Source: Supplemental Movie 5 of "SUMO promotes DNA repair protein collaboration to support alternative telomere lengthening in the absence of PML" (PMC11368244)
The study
The authors use human U2OS cancer cells, which maintain telomeres by the ALT pathway, and a PML knockout line lacking PML bodies. They ask what the small modifier protein SUMO does at telomeres without PML, using a chemical dimerizer to link chosen proteins to the telomere protein TRF1.

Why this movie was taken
It tests a SUMO3 mutant (FKIK changed to FAAA) that cannot bind SUMO interaction motifs (SIMs), for comparison with normal SUMO3. Live PML knockout U2OS cells express mCherry-eDHFR-SUMO3 mutant and 3xHalo-GFP-TRF1, which marks telomeres. The dimerizer (TFH), designed to bind both eDHFR and Halo, was added after the first time point. Left panel: composite, SUMO3 mutant magenta and TRF1 green; middle: SUMO3 mutant alone; right: TRF1 alone. Spinning-disk microscopy, with maximum projections of z-stacks described for image processing; frames about 5 min apart. The printed clock runs from 2 to 146 min. Scale bars 5 µm.

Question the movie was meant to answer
After dimerizer addition, does the distribution of the SUMO3 mutant change, and do the number, size, brightness or movement of TRF1 foci change over time?

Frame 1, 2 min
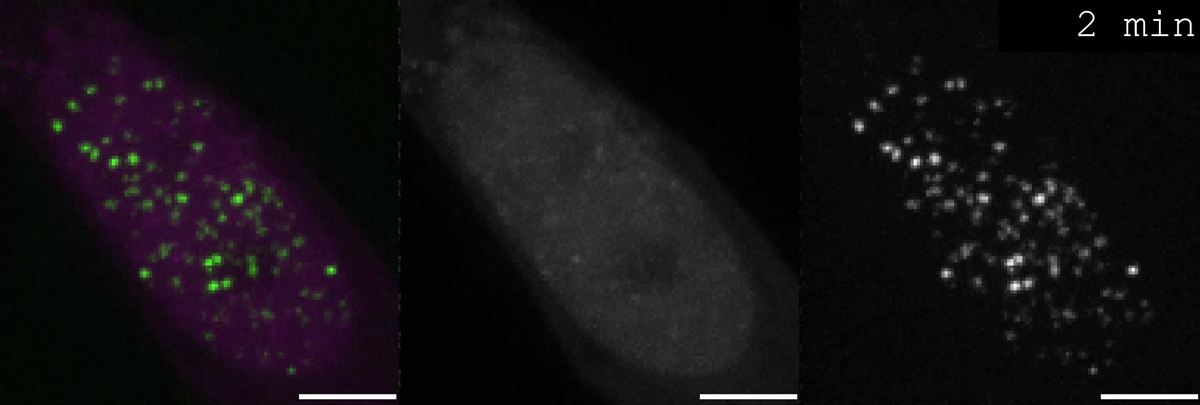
This U2OS nucleus keeps its telomeres long by ALT, a recombination-based pathway that copies telomeric DNA from other telomeres. In ALT cells, some telomeres cluster in PML bodies, condensates organised by many weak SUMO–SIM contacts (PMC6814596), which can hold telomeres together. This line lacks PML, so that scaffold is gone. The dimerizer will bridge Halo on TRF1, which sits on telomeric repeats, to eDHFR on the SUMO3 mutant. Because the mutant cannot engage SIMs, the experiment separates simply bringing SUMO to telomeres from the SUMO–SIM contacts that might then cluster them.

At 2 min, before dimerizer, the two proteins are essentially independent. TRF1 marks roughly a hundred small, mostly separate foci across the nucleus. Their brightness varies widely, as expected from the very uneven telomere lengths of ALT cells, although some bright or elongated foci may be neighbouring telomeres that touch or overlap in projection. The SUMO3 mutant is spread through the nucleoplasm, weaker in the cytoplasm and in a patch that is probably a nucleolus. Its few faint specks show no clear match to TRF1. Averaged over all telomeres, its signal is only about a twentieth above the nucleoplasm and greatest at the brightest TRF1 foci, which could be GFP bleed-through or a trace of SUMO already on telomere proteins. This is the baseline for both recruitment and clustering.

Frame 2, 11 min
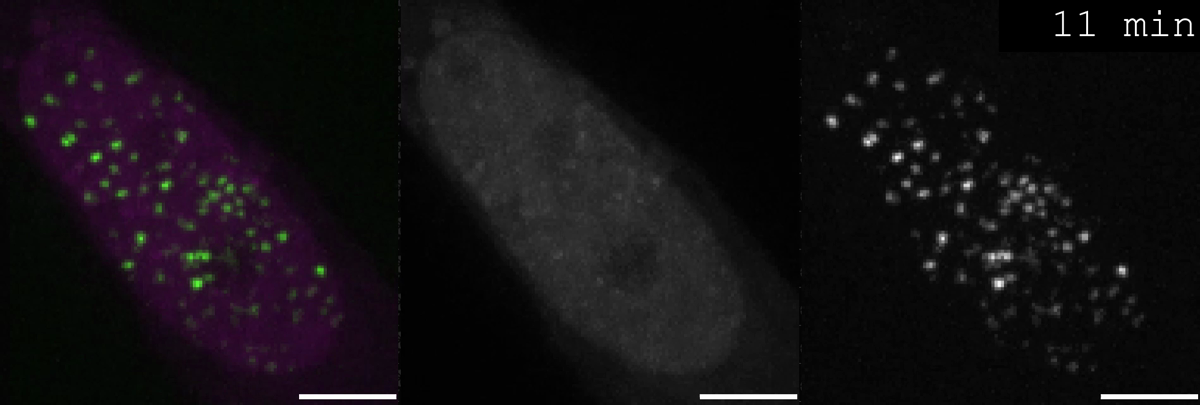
In the first minutes after dimerizer addition, the SUMO3 mutant is at most beginning to load onto telomeres. Its nucleoplasmic pool is still diffuse, but there are slightly more faint specks, and a few in the mid-nucleus appear to lie at or near TRF1 foci. This would fit the dimerizer entering the cell and starting to bridge eDHFR to Halo-TRF1, though the specks are barely above background. The probable nucleolus still excludes the mutant.

The telomeres remain numerous and scattered. Allowing for a shift of the whole nucleus, most keep their neighbourhood, while individual foci move locally. Two neighbouring pairs toward one nuclear end have drawn close enough to overlap, but other close foci remain distinct. Chromatin-tethered telomeres normally jostle over such distances, and projection can overlay foci at different depths, so these contacts are not yet evidence of fusion or of SUMO-driven clustering.

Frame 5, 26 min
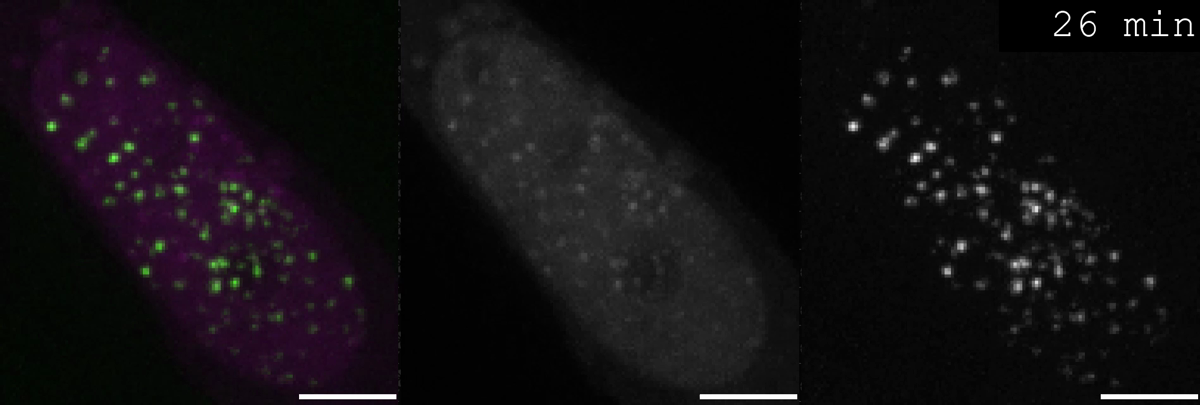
The SUMO3 mutant is now loading onto telomeres. Its foci sharpen gradually from 16 to 26 min, and many lie on TRF1 foci, including a bright telomere near one nuclear end and the crowded group mid-nucleus. This supports the earlier hint of recruitment and fits the dimerizer progressively bridging eDHFR to Halo-TRF1. Most of the mutant remains nucleoplasmic, probably because it outnumbers the TRF1 sites or because bridging is still incomplete.

Recruitment has not so far pulled the telomeres together. TRF1 foci remain numerous and small, and their neighbourhoods persist as the nucleus drifts. In the mid-nuclear group, foci crowd together, resolve and crowd again, while a bright focus near the probable nucleolus and its close neighbour move apart. An elongated pair toward one end stays lobed rather than rounding into one focus. These reversible contacts look like local chromatin motion plus projection overlap. Bringing SUMO to telomeres without SIM binding therefore appears insufficient for clustering at this stage, though loading is still modest.

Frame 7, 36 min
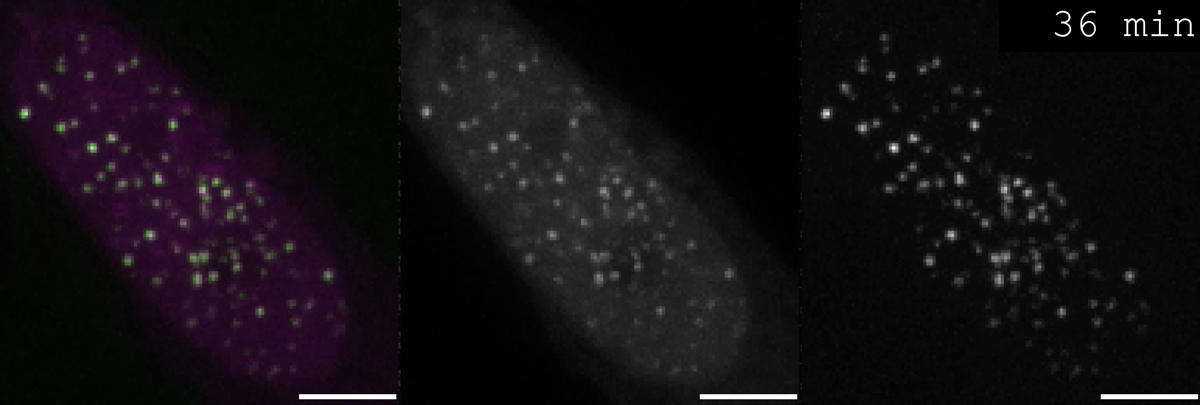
The dimerizer is now loading the SIM-binding-deficient mutant onto telomeres across the whole nucleus. Mutant foci strengthen at 31 min and more steeply by 36 min, and nearly every bright TRF1 focus now has a mutant partner, including those bordering the probable nucleolus. Brighter telomeres generally carry more mutant, as expected if recruitment follows the number of Halo-TRF1 sites on each telomere. A large nucleoplasmic pool remains, so supply of the mutant is probably not limiting.

Even with this heavier load, the telomeres do not coalesce. As the nucleus drifts, the TRF1 pattern moves with it and the foci stay small and numerous. The lobed pair toward one end separates into two foci, so their overlap was reversible, while the crowded mid-nuclear group merely rearranges into a partly overlapping chain. The earlier caveat of modest loading therefore weakens: concentrating SUMO at telomeres without SIM contacts apparently does not hold them together, at least so far.

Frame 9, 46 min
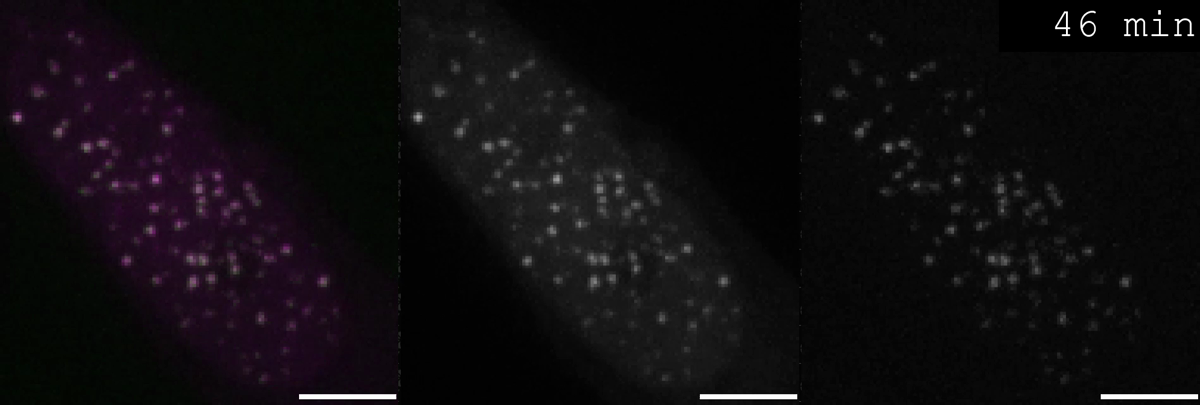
The SIM-binding-deficient mutant becomes still more concentrated on telomeres. Its foci strengthen most clearly by 41 min and remain prominent at 46 min, while the nucleoplasmic pool weakens, as expected if the dimerizer is transferring free mutant onto TRF1, although bleaching could also lower that pool. Even dim telomeres now commonly carry a mutant partner.

TRF1 foci dim together across the nucleus, by about 40% between 41 and 46 min, yet their pattern persists. This argues against selective telomere loss; bleaching or a focus change is likely, and energy transfer from GFP to nearby mCherry could contribute. The rising mutant-to-TRF1 contrast therefore overstates the extra loading.

The telomeres still do not cluster. The crowded mid-nuclear chain resolves into more distinct foci, while two neighbours toward one nuclear end draw together but remain lobed. Such opposing local movements fit tethered chromatin motion, strengthening the view that SUMO recruitment without SIM contacts does not bind telomeres together.

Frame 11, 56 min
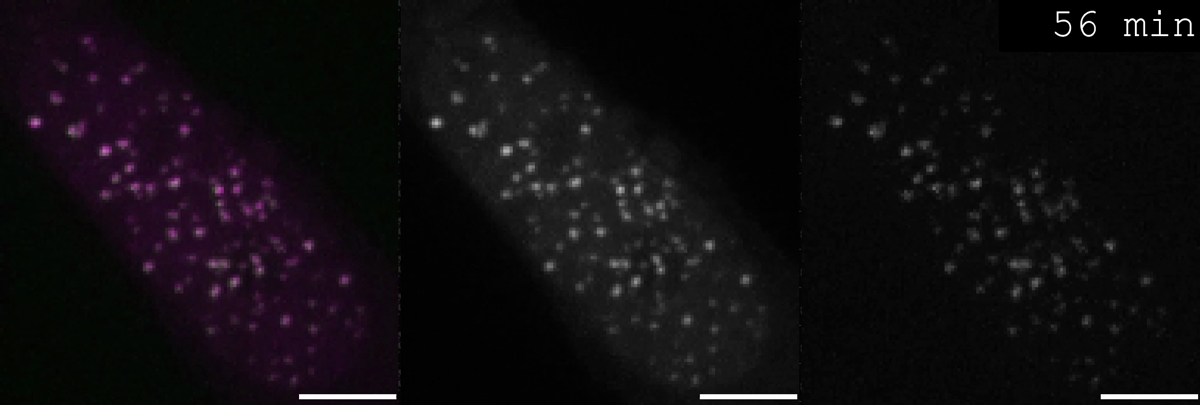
The telomeres keep accumulating the SIM-binding-deficient mutant, but more slowly. Its mid-nuclear foci are modestly brighter by 56 min, and faint telomeres toward the nuclear ends keep mutant partners. The nucleoplasmic pool changes little, so free mutant probably remains in excess and accessible TRF1 sites may be nearing occupancy. TRF1 signal is flat to slightly lower, so the rising mutant-to-TRF1 ratio may again partly reflect GFP bleaching or energy transfer.

This heavier load still produces no net clustering. As the nucleus drifts, the telomere pattern travels with it and its foci remain numerous and small. Two bright neighbours beside the probable nucleolus close into a short bar but do not round up, while the pair just beneath them stays separate. In the mid-nuclear group, a short row loosens as some of its members approach other telomeres. Contacts forming in one place and opening in another still fit local chromatin motion and projection overlap, not the lasting adhesion expected of a telomere condensate.

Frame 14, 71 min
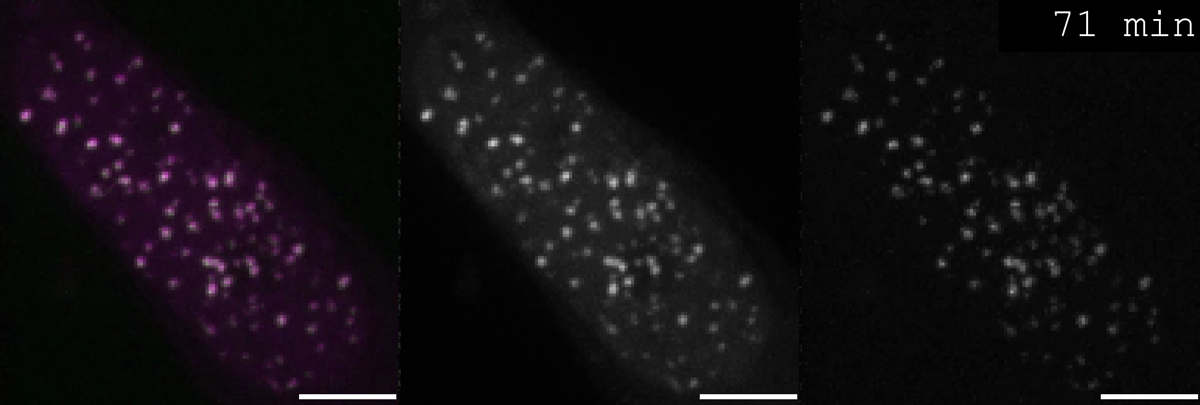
The SIM-binding-deficient mutant stays densely loaded on telomeres, with little sign that recruitment is still accelerating. Its foci and the TRF1 foci brighten together, mostly between 61 and 66 min, so a return toward better focus is likelier than a burst of loading. The TRF1 rebound also means that bleaching or energy transfer cannot alone explain the earlier dimming. The persistent nucleoplasmic pool still fits excess free mutant and nearly filled TRF1 sites.

Telomeres keep meeting and parting without net clustering. Toward one nuclear end, a bright telomere separates from the dimmer neighbour it overlapped at 56 min. The bar beside the probable nucleolus reopens into two lobes, then becomes a bent, uneven chain, never rounding up. In the mid-nuclear group, several close foci rearrange into two compact bright ones by 71 min, possibly by overlap in projection; whether they stay joined would test for real adhesion. Elsewhere the pattern persists, so dense SUMO without SIM contacts still seems unable to hold telomeres together.

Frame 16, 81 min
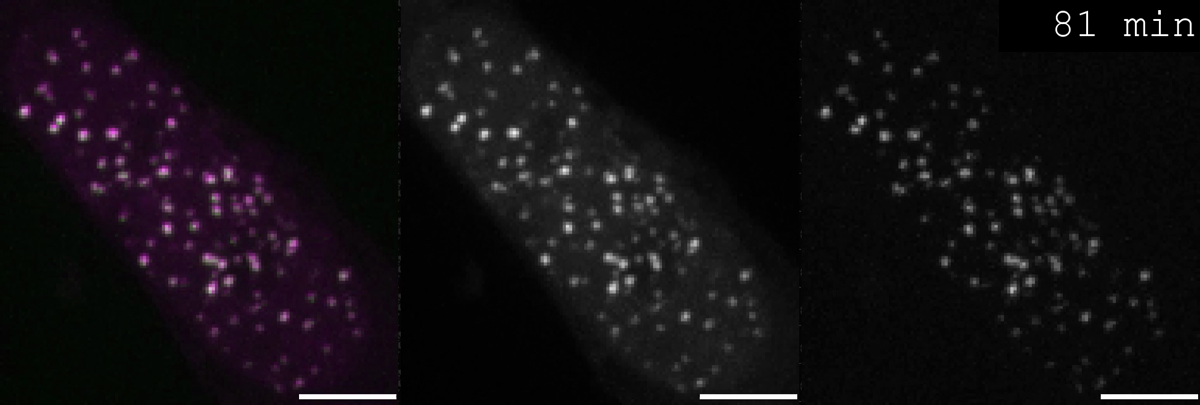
The telomeres keep their load of SIM-binding-deficient mutant and still come apart after contact. Near one nuclear end, a bright telomere focus that looked single at 71 min resolves by 76 min into two, each carrying TRF1 and mutant, and they remain distinct though nearly touching at 81 min. In the mid-nuclear group, an overlapping pair likewise opens into two separate foci. Even heavily loaded neighbours therefore do not stick, consistent with tethered chromatin motion and the absence of SIM-mediated bridging.

The two compact foci that formed in that group by 71 min persist, but one stays elongated. Ten minutes of proximity, possibly only in projection, cannot establish adhesion. The chain beside the probable nucleolus briefly parts into clearer lobes, then closes again without rounding.

Mutant and TRF1 foci both dim at 76 min and by 81 min rebound above their 71 min level, by about a fifth to a quarter in each. The nucleoplasmic pool dips and recovers too, and the mutant-to-TRF1 ratio hardly changes, so a focus change is likelier than release and reloading. Recruitment per telomere appears close to a plateau.

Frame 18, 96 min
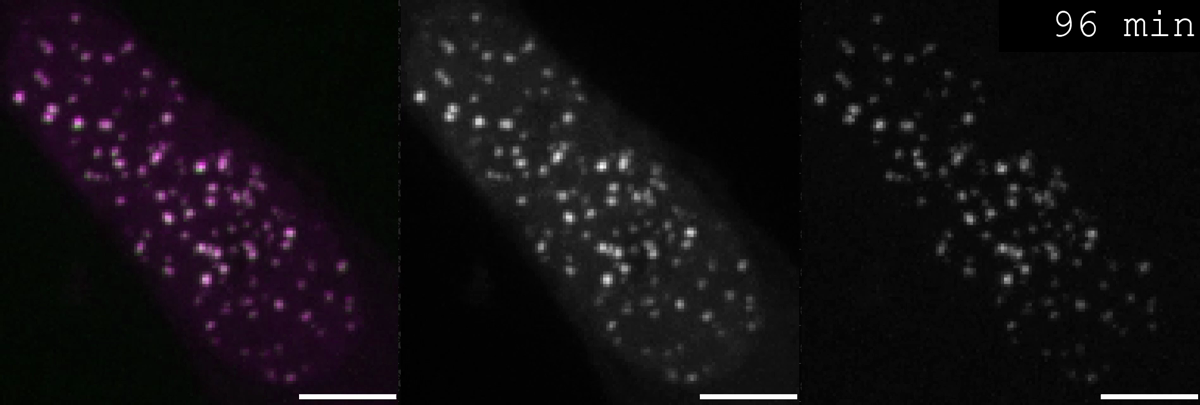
With recruitment near its plateau, the telomeres keep exchanging neighbours without building larger clusters. The mutant stays on the TRF1 foci and its nucleoplasmic pool persists. Its foci are slightly dimmer at 86 min and recover by 96 min, within the earlier focus-like fluctuation.

The pair near one nuclear end that resolved at 76 min draws closer by 86 min but is still two-lobed at 96 min, so repeated contact has not fused it. Along the nuclear edge, a dim elongated focus opens into a short row of faint foci, while a bright telomere nearer the middle approaches a dimmer neighbour to form a slanted bar. The chain beside the probable nucleolus also stays lobed.

In the mid-nuclear group, the two compact foci from 71 min persist, one still elongated. Some associations may therefore be long-lived, perhaps through shared chromatin territory or ALT-related contacts, but they recruit no obvious additional telomeres. This still fits tethered motion without SIM-dependent coalescence.

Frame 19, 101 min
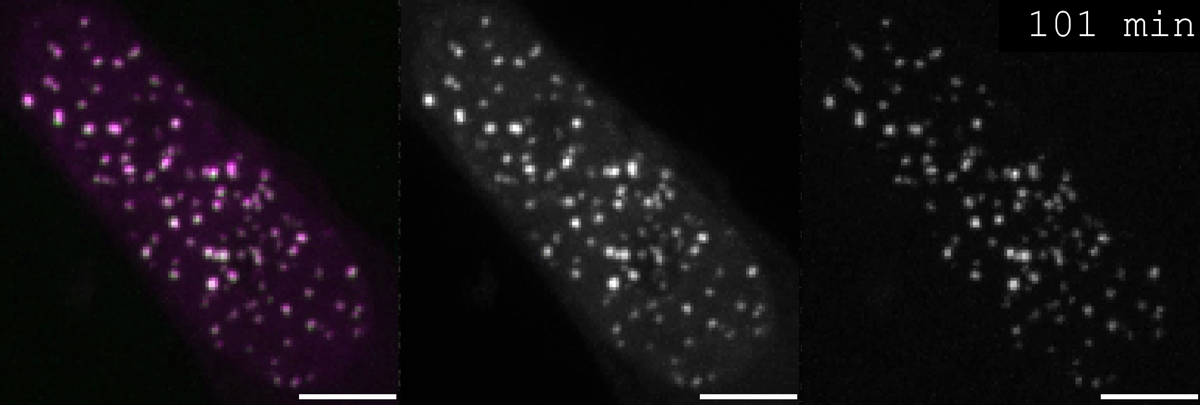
The telomeres keep their mutant load, and one of the longer-lasting contacts now loosens. In the mid-nuclear group, one of the two compact foci present since 71 min widens into two lobes, each with mutant and TRF1, so it probably held two neighbouring telomeres that had overlapped rather than fused. This weakens the earlier suggestion of a long-lived association there. Its companion stays compact and elongated.

Elsewhere contacts shift in the other direction. The pair near one nuclear end, two-lobed at 96 min, draws into a single elongated focus, much as it had looked before resolving at 76 min. The chain beside the probable nucleolus swings slightly but keeps its lobes. Opening and closing at different sites over five minutes still fits tethered chromatin motion and projection overlap.

Mutant and TRF1 foci brighten sharply together, by roughly a quarter to a third, and the mutant foci now exceed every earlier level. The mutant-to-TRF1 ratio does not rise, however, and the nucleoplasmic pool brightens slightly too, so a shared focus-like change explains this better than a new burst of loading. Recruitment per telomere still appears near plateau. The foci remain numerous and show no net coalescence without SIM contacts.

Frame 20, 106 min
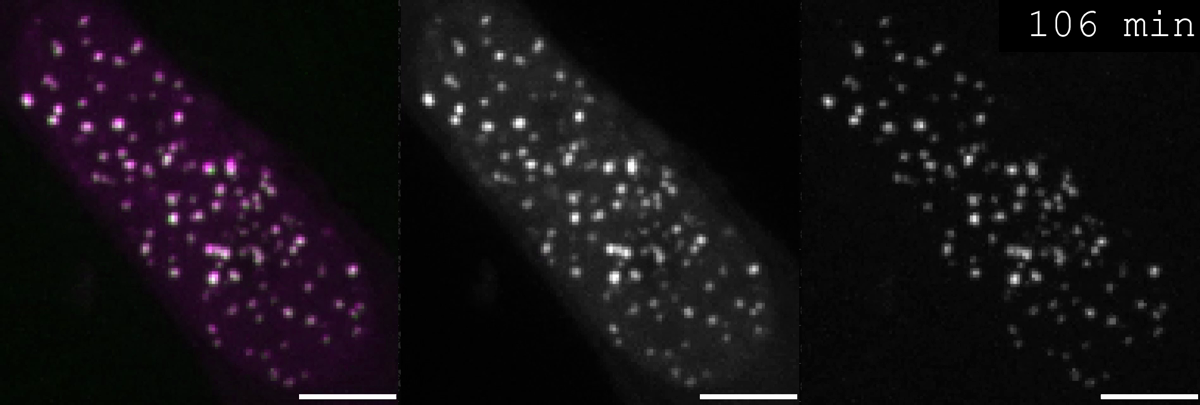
The telomeres that part tend to meet the same neighbours again, and those that meet part again, as expected if each jostles within a small chromatin-confined territory. Near one nuclear end, the pair that had merged into one elongated focus at 101 min reopens into two distinct foci, each with TRF1 and mutant. This is its second visible separation since 71 min, so dense SIM-binding-deficient mutant does not lock these neighbours together.

In the mid-nuclear group, the focus that had widened into two lobes closes into a compact one again. Its opening was therefore not a lasting separation: those telomeres may be persistent neighbours, or their overlap in projection may simply vary. The elongated companion is unchanged. A slanted bar nearby separates more clearly into a bright and a dimmer telomere.

The mutant stays on TRF1 foci with a similar nucleoplasmic pool, so loading still looks near plateau. Foci remain numerous, with no net coalescence.

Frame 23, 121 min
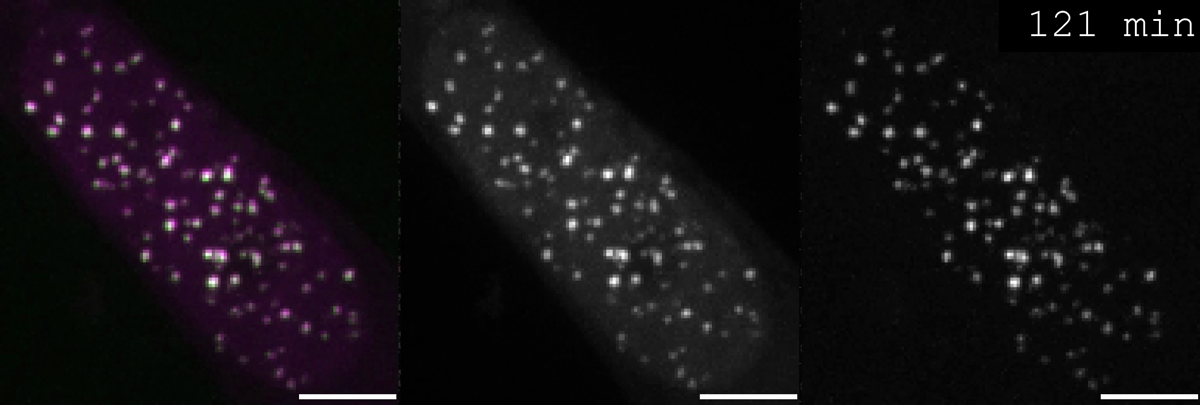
The telomeres still separate after repeated contact, despite about two hours of loading with SIM-binding-deficient mutant. The pair near one nuclear end overlaps as an elongated focus at 111 min, then reopens by 116 min and stays two-lobed at 121 min, its third visible separation since 71 min. Toward the opposite end, two loaded neighbours that lean together as a tilted, two-lobed focus at 111 min swing to lie side by side and part a little by 116 min. Meanwhile the slanted bar in mid-nucleus closes again, so opening and closing still occur together, as expected of tethered chromatin without lasting adhesion.

The two compact mid-nuclear foci persist without gathering obvious additional telomeres. Mutant foci look modestly dimmer relative to TRF1 from 116 min, probably through mCherry bleaching or a small focus difference; partial release cannot be excluded, but every bright telomere keeps its mutant partner. Recruitment remains past its main rise, with no net coalescence.

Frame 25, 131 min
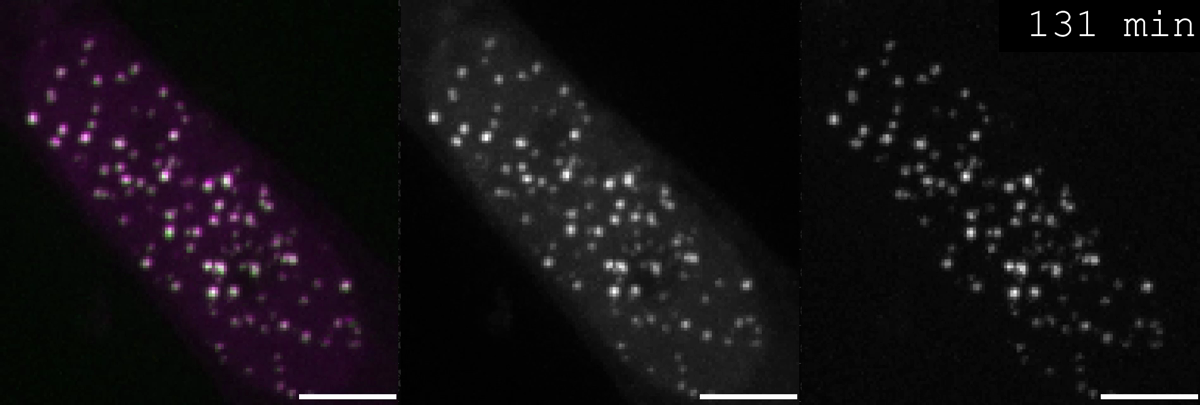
Telomeres keep trading contacts over these ten minutes, with SIM-binding-deficient mutant still loaded on them and no sign of building clusters. In mid-nucleus, the slanted bar that had closed by 121 min loosens at 126 min and by 131 min leaves a compact bright telomere with dimmer neighbours beside it. The chain beside the probable nucleolus also shows clearer lobes. Meanwhile, a dim telomere toward one nuclear end moves up to a bright neighbour, and two similar foci toward the opposite end draw into a short bar. The repeatedly meeting pair near the first end stays two-lobed. This balance still fits chromatin-limited motion and projection overlap rather than SUMO-driven adhesion.

The two compact mid-nuclear foci remain separate from each other. Mutant signal does not fall further relative to TRF1, which weakens the possibility of progressive release raised at 121 min. Loading therefore persists without net coalescence.

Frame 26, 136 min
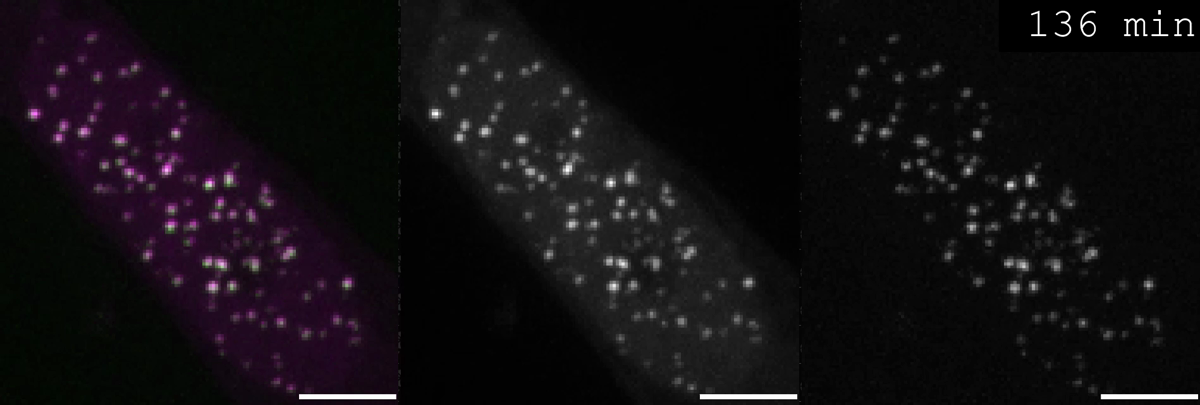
The telomeres keep jostling within their neighbourhoods, with their load of SIM-binding-deficient mutant intact and no net coalescence. Along the nuclear edge, a dim elongated focus loosens into a brighter telomere with a faint trailing neighbour. In the other direction, a nearby dim pair in mid-nucleus closes up, and a dim telomere draws toward the compact bright one left when the slanted bar loosened. The short bar toward the opposite end swings to a tilt but does not round up. The repeatedly meeting pair near the first end stays two-lobed. Contacts still open and close over the same five minutes, as expected of tethered chromatin and projection overlap.

TRF1 foci dim across the nucleus, and many mutant foci dim modestly too, while their positions and pairing persist. A focus change or bleaching explains this better than release of SUMO or loss of telomeric TRF1.

